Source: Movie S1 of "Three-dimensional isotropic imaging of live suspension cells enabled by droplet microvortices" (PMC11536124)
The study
The authors enclose single live, non-adherent cells in water-in-oil droplets, hold the droplets in an array of circular inverted microwells in a PDMS chip, and pass oil continuously through the chip. They develop this as a platform for three-dimensional imaging of unfixed cells that are not attached to a surface.

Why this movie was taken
It is part of the characterisation of how the external oil flow rate affects an enclosed cell. It shows one K562 cell (a human myelogenous leukaemia line that grows in suspension) inside one trapped droplet, with oil flowing at 2 µL per min. A companion movie uses 10 µL per min. Single brightfield panel, greyscale, no fluorescent marker. The large circle is the droplet in its trap and the smaller textured round object inside it is the cell. The droplet liquid is isotonic buffer (DPBS with 16% Optiprep). Scale bar 20 µm. No clock is printed, and the frame interval and total duration of this movie are not stated.

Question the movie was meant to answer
What does a cell inside a trapped droplet do at this oil flow rate, and how fast does it happen?

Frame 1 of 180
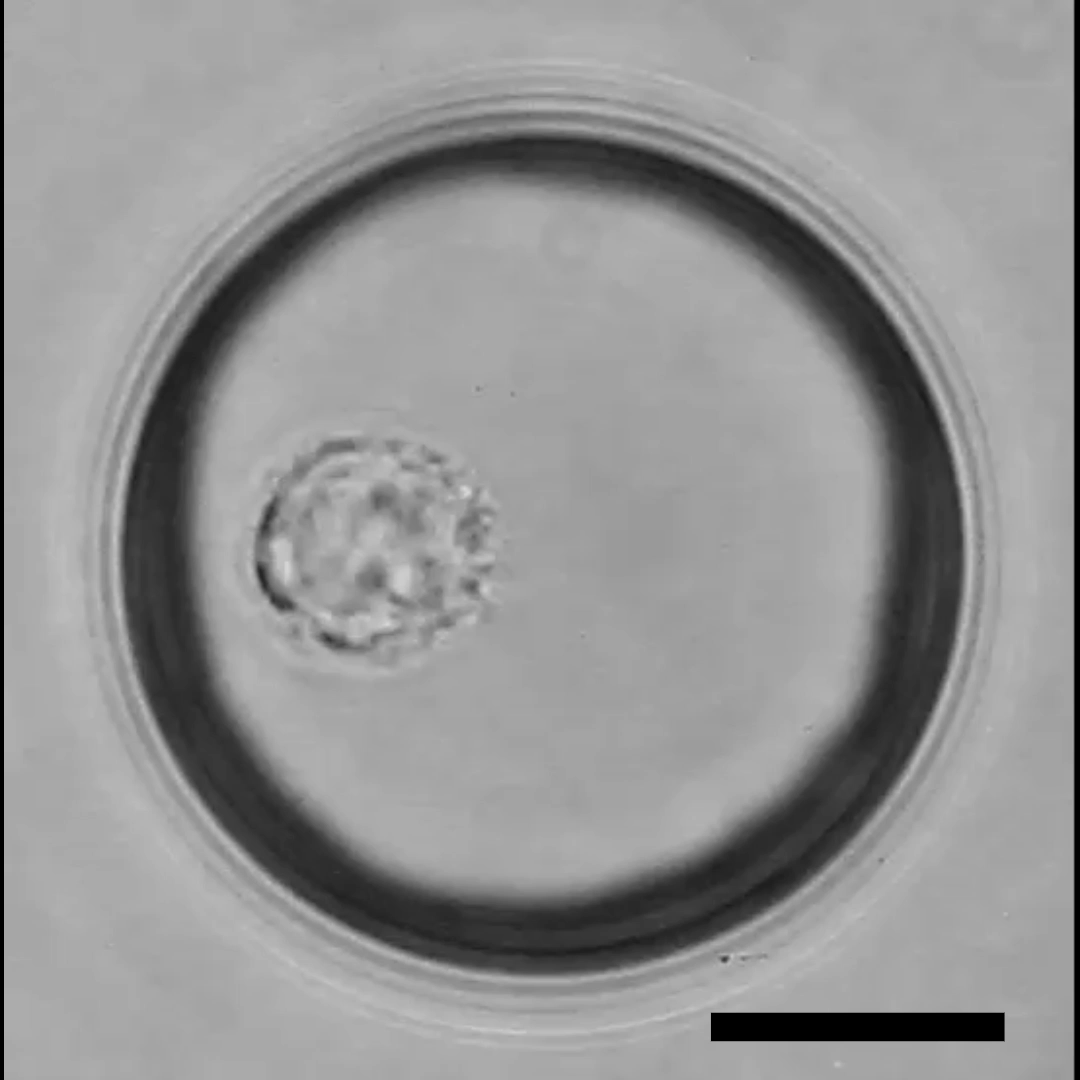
A single K562 leukaemia cell floats unattached in isotonic buffer, so it has no substrate to pull on and its position and orientation are set mainly by the fluid around it. The droplet is held in its microwell, but oil passing outside can drag on the oil-water interface, and in other droplet systems that shear drives recirculation of the liquid inside. At this scale viscosity dominates, so a suspended cell should turn or drift with the local flow and stop almost at once if the flow stops. The Optiprep probably brings the buffer closer to the cell's density and slows settling. The experiment asks whether oil at 2 µL per min moves the cell, and how.

The cell is round and about 16 µm across, in a droplet roughly 57 µm wide, and it lies well off-centre with a thin layer of buffer separating it from the droplet edge in this view. Its outline is continuous and its cytoplasm granular, with no large blebs or obvious swelling, which fits an intact cell, though brightfield alone cannot prove viability. The surface is rougher on the side facing the droplet centre, probably from small membrane projections or folds. That asymmetry and the internal granules are natural landmarks for detecting rotation; one frame cannot show motion.

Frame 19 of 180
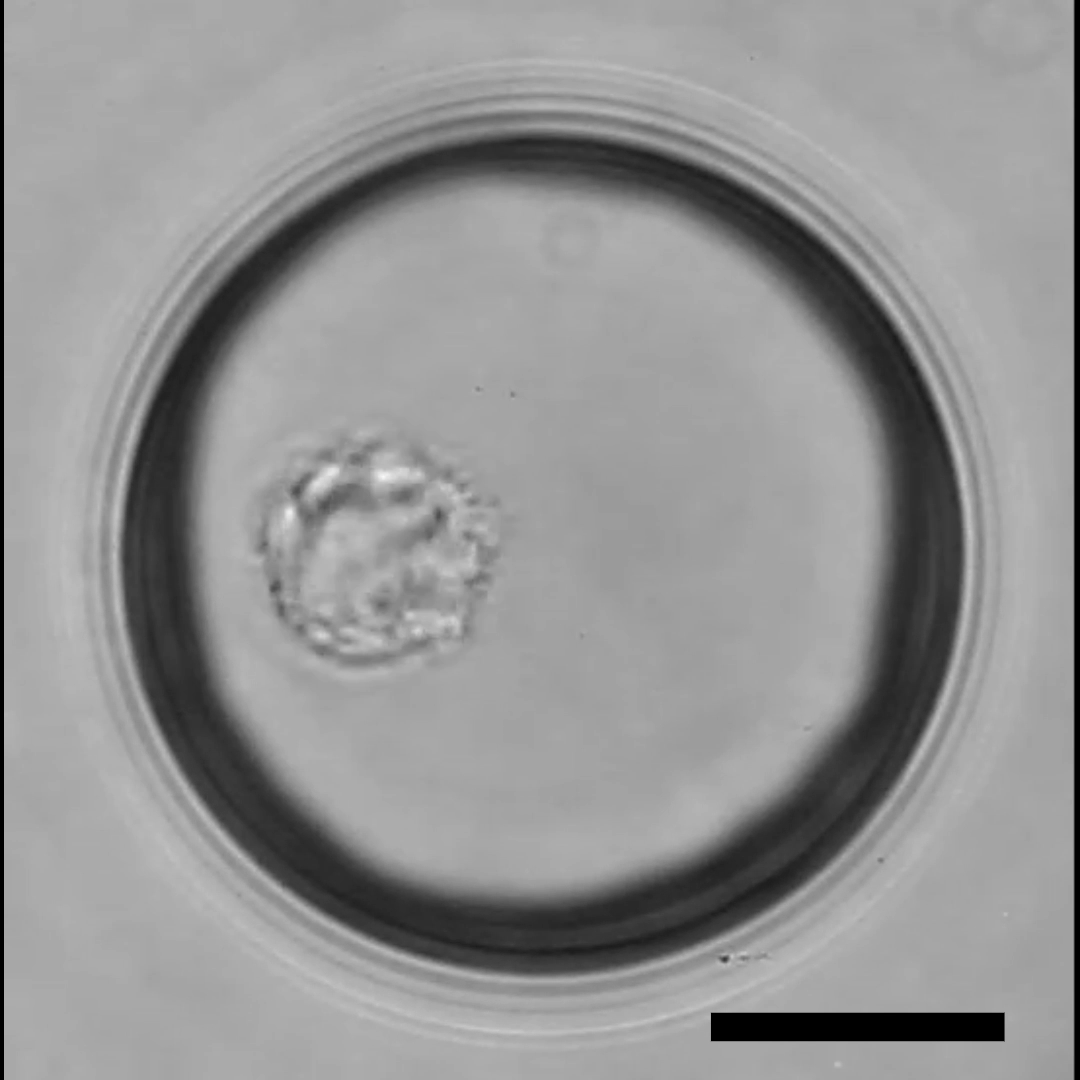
The cell is turning in place: over these 18 frames its centre barely moves and its diameter holds, yet the granules in view are replaced by a new set every few frames. A spin within the image plane would carry the same pattern around the centre. Here granules appear and vanish instead, so the cell is probably rolling out of plane and bringing different faces into focus. The rough surface stays toward the droplet centre throughout, which suggests that the rotation axis lies near the image plane and passes close to that pole.

Recirculating buffer, driven by oil drag on the interface, is the likely source of torque, though the flow itself is not visible. Refocusing is unlikely because the droplet rim stays equally sharp, and organelle rearrangement alone would not easily renew the whole pattern. By the current frame a broad, smoother region with a curved border has come into view, possibly the nucleus. The starting pattern has not clearly returned, so no period can be given yet.

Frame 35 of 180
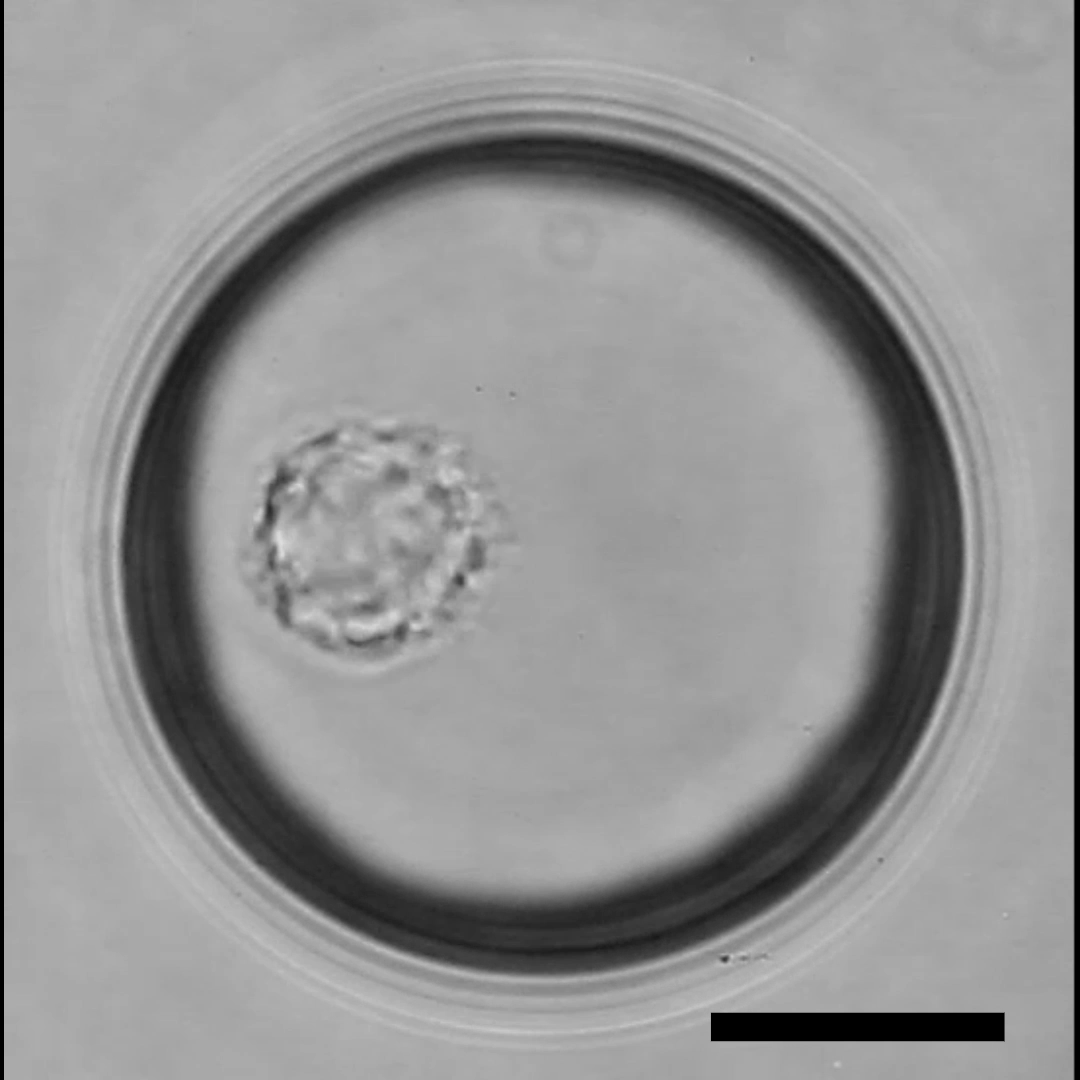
The cell keeps rolling out of plane, and a feature inside it now shows the motion. A round dark spot lies close to the cell's middle at frame 30 and moves steadily to about 4 µm below it by frame 34, at about 1 µm per frame and with little sideways shift. That path fits rotation about an axis lying roughly in the image plane, from the rough pole to the opposite pole nearest the droplet edge. Another round spot above the middle at frame 22 has a possible counterpart about 2 µm lower at frame 24, but frame 23 does not link them securely. Small projections persist at both ends, as expected of poles, while the structures between them are replaced.

The smooth interior is probably the nucleus and the spots perhaps nucleoli, which are often prominent in leukaemia cells, though brightfield cannot confirm this. By the current frame the spots are less distinct and a granular rim encircles the smooth interior. The cell's centre shifts by only about 1 µm, so it turns with little net transport, as in a locally sheared flow. No earlier view has clearly recurred, so the period remains open.

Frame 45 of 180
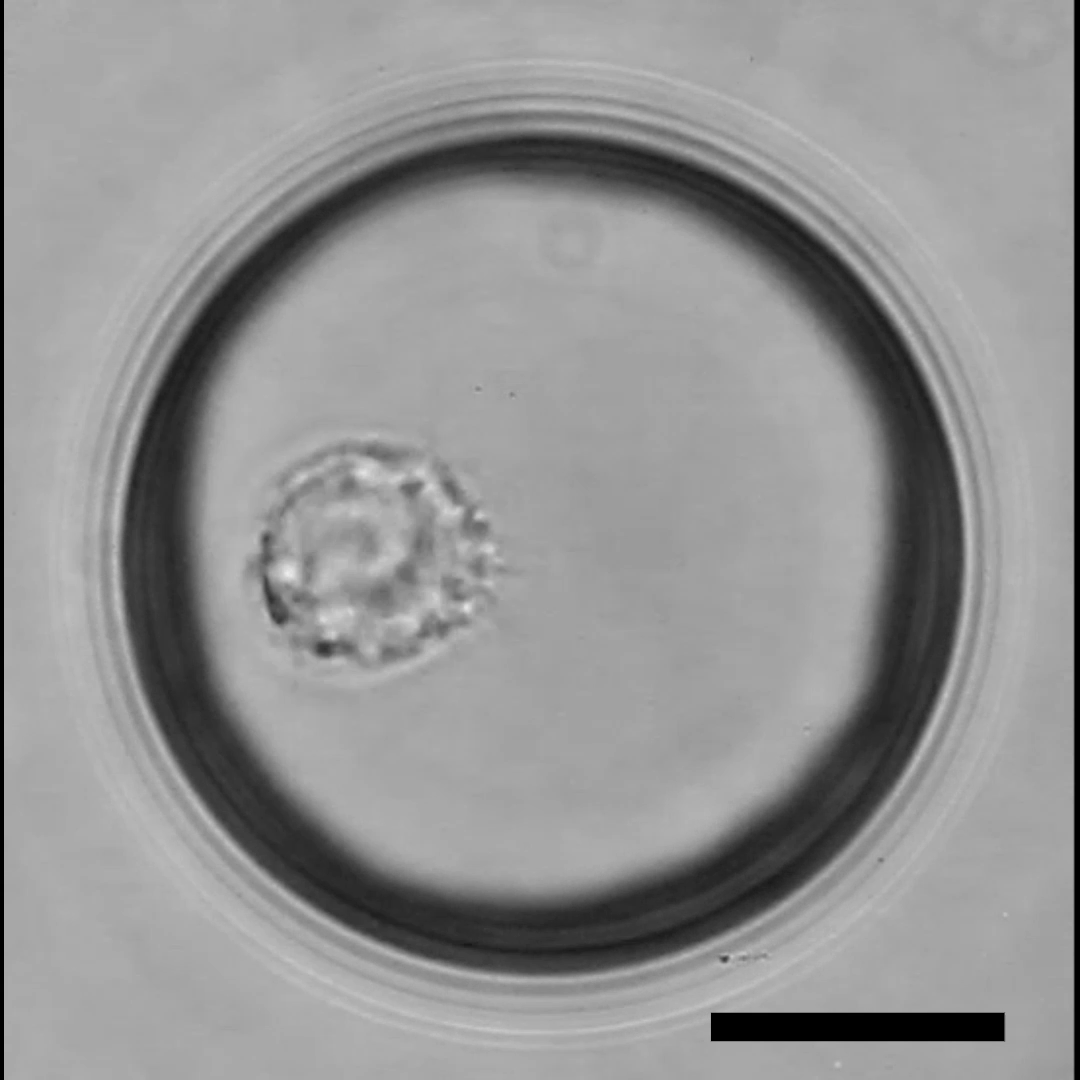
The cell completes its first full turn in this stretch. Frame 41 brings back the opening view of the cell, and frames 42 to 45 then replay frames 3 to 6 in order: the bright granule beside the edge-facing pole, the dark bar across the middle at frame 43 as at frame 4, and the curved border ringing the interior at frame 45 as at frame 6. One turn therefore takes about 39 frames, roughly 9° per frame. Surface and interior return together, so the whole cell turns as one body and its organelles rearrange only modestly within a turn.

The granule beside the edge-facing pole stays within about 1 µm from frame 42 to 45 while the structures over the middle change at every step, as expected of material near the axis and midway between the poles. At this rate nothing in the cell can travel more than about 1.3 µm per frame, so the dark spot above the middle at frame 42 and the bar about 2 µm lower at frame 43 are probably different structures. The spiky projections persist at the rough pole. The cell's centre shifts about 1 µm, back toward where it lay in the opening frames, so this looks like a wobble tied to the turn rather than drift.

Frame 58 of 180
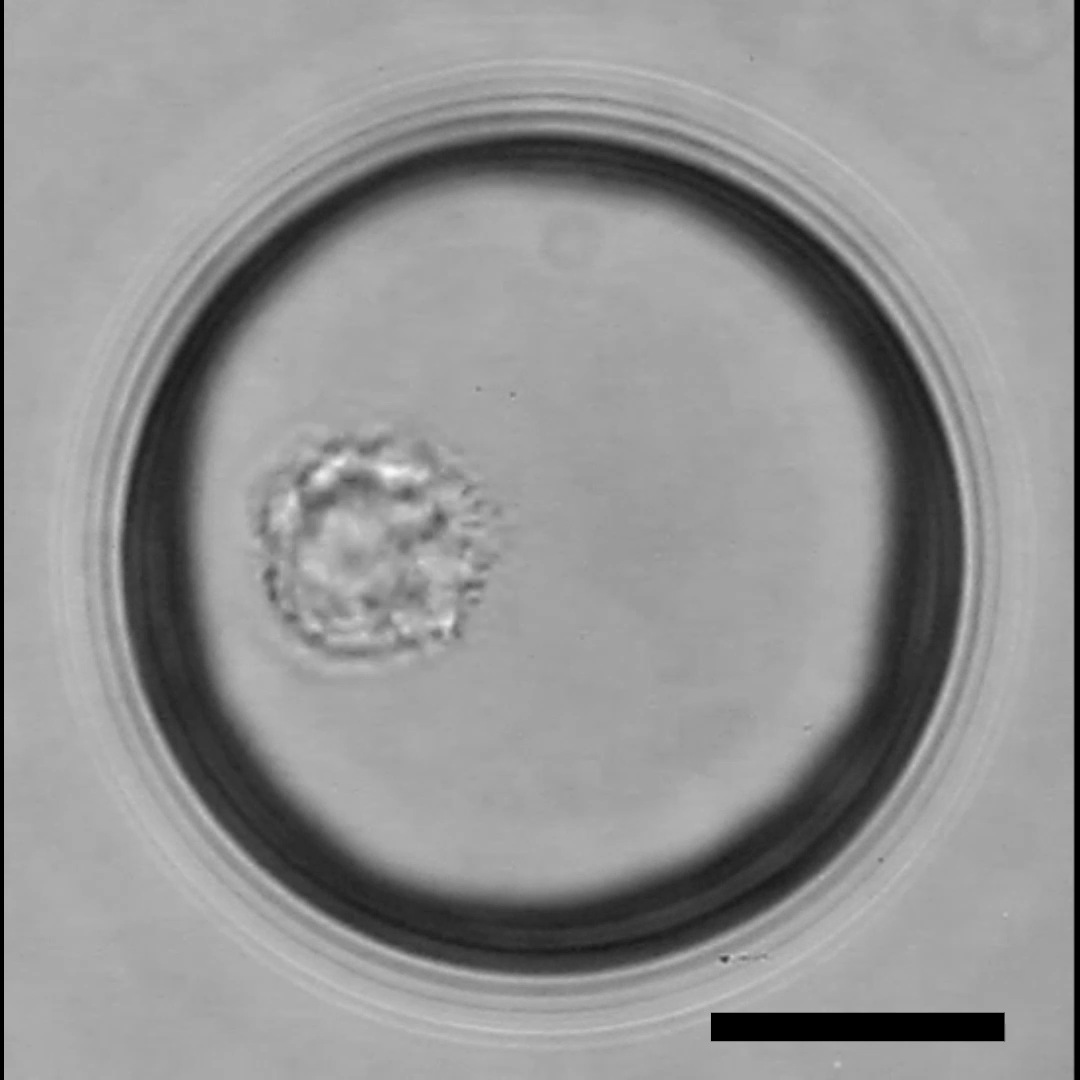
The cell keeps rolling in place and replays its first turn in order, now exposing its internal asymmetry. At frames 51 and 54 a smooth, rounded interior, probably the nucleus, lies toward the droplet edge, with granular cytoplasm between it and the rough pole. An off-centre nucleus with microvilli-like projections gathered at the opposite end would make this a polarised cell, though brightfield cannot confirm either structure. By frame 58 a coarse dark and bright band arches over the upper part of that smooth region, as it did at frame 19, 39 frames earlier. The same face has come round again, which confirms the period and shows that this arched border outlasts a turn. The centre shifts by less than 1 µm, so the flow still turns the cell much more than it carries it.

The bright granule by the edge-facing pole is no longer recognisable by frame 47, so it probably lies near the axis rather than on it. The rough end narrows to a tip at frames 47 and 48 and shows a broad row of short spikes by frame 58, so the axis probably crosses this patch off-centre.

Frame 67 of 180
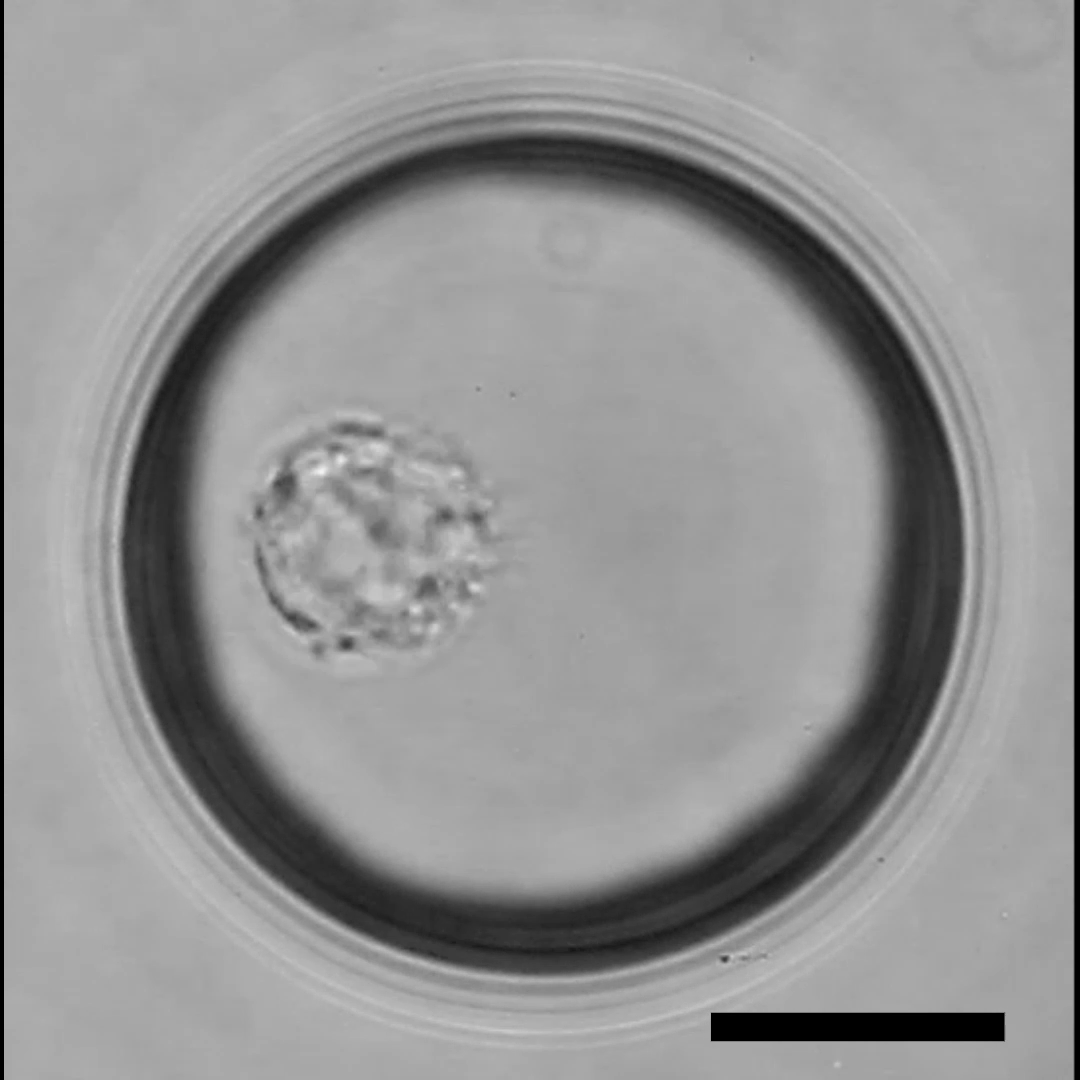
The cell keeps rolling at the same rate, and the views seen from frame 20 onward return in order 39 frames later. At frame 61 a round dark spot sits in the upper part of the smooth, probably nuclear interior, with a bright fold on the lower flank beside the rough pole, the pairing seen at frame 22. The spot is therefore probably a lasting structure such as a nucleolus, carried round with the cell. It cannot be followed securely from one frame to the next here, because other spots enter focus as it moves.

The surface gives a cleaner track: a corner in the outline on the edge-facing side slides from about 2 µm above the level of the cell's centre at frame 61 to about that level by frame 66, as expected of a fixed ridge passing close to the axis. The projections still mark the pole toward the droplet centre, and by frame 67 some appear as fine filaments reaching into the buffer. The cell's centre moves less than about 1 µm, and it shows no blebbing or swelling.

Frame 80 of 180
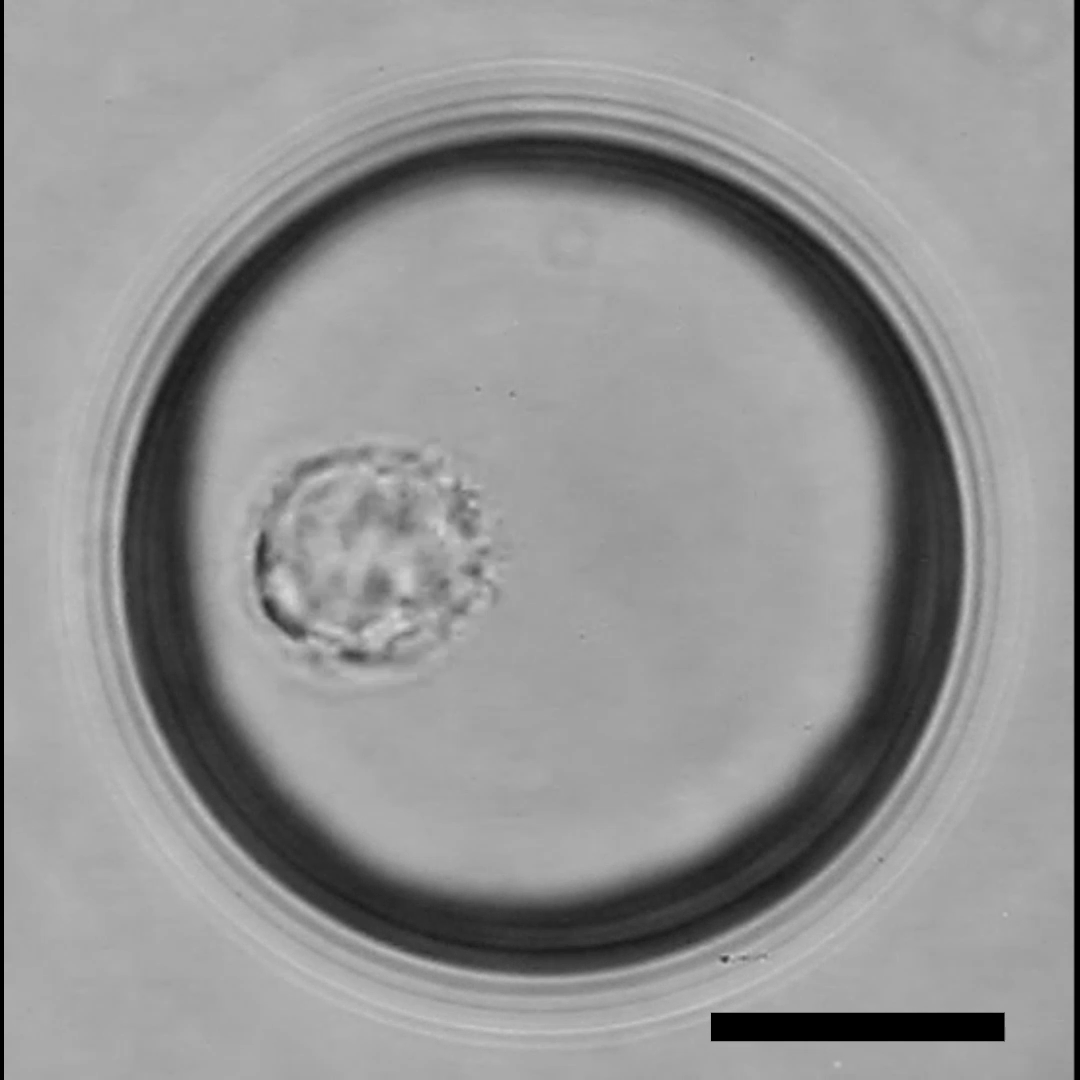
The cell completes its second full turn: by frame 80 it shows the face seen at frame 41 and at the start. On the way, the dark spot in the probable nuclear interior crosses the middle at about frame 69 and lies about 4 µm below it at frame 73, moving about 1 µm per frame with little sideways shift, exactly as at frames 30 to 34. At 39 frames per turn, that speed puts the spot about 6 µm from the axis. It is well away from the middle of the cell yet turns with it.

The surface repeats too. A curled fold stands on the lower flank beside the rough pole at frame 77, as at frame 38. The outline is also notched on its upper side at frame 69, but half a turn takes 19 to 20 frames, so that notch and the lower one nine frames later are different folds. The corner near the edge-facing pole continues down to about 3 µm below centre by frame 73, which fits an uneven surface turning through focus better than fresh membrane reshaping.

The spiky pole persists, while the cell's centre moves about 1.4 µm, close to the swing it made over the same part of the previous turn.

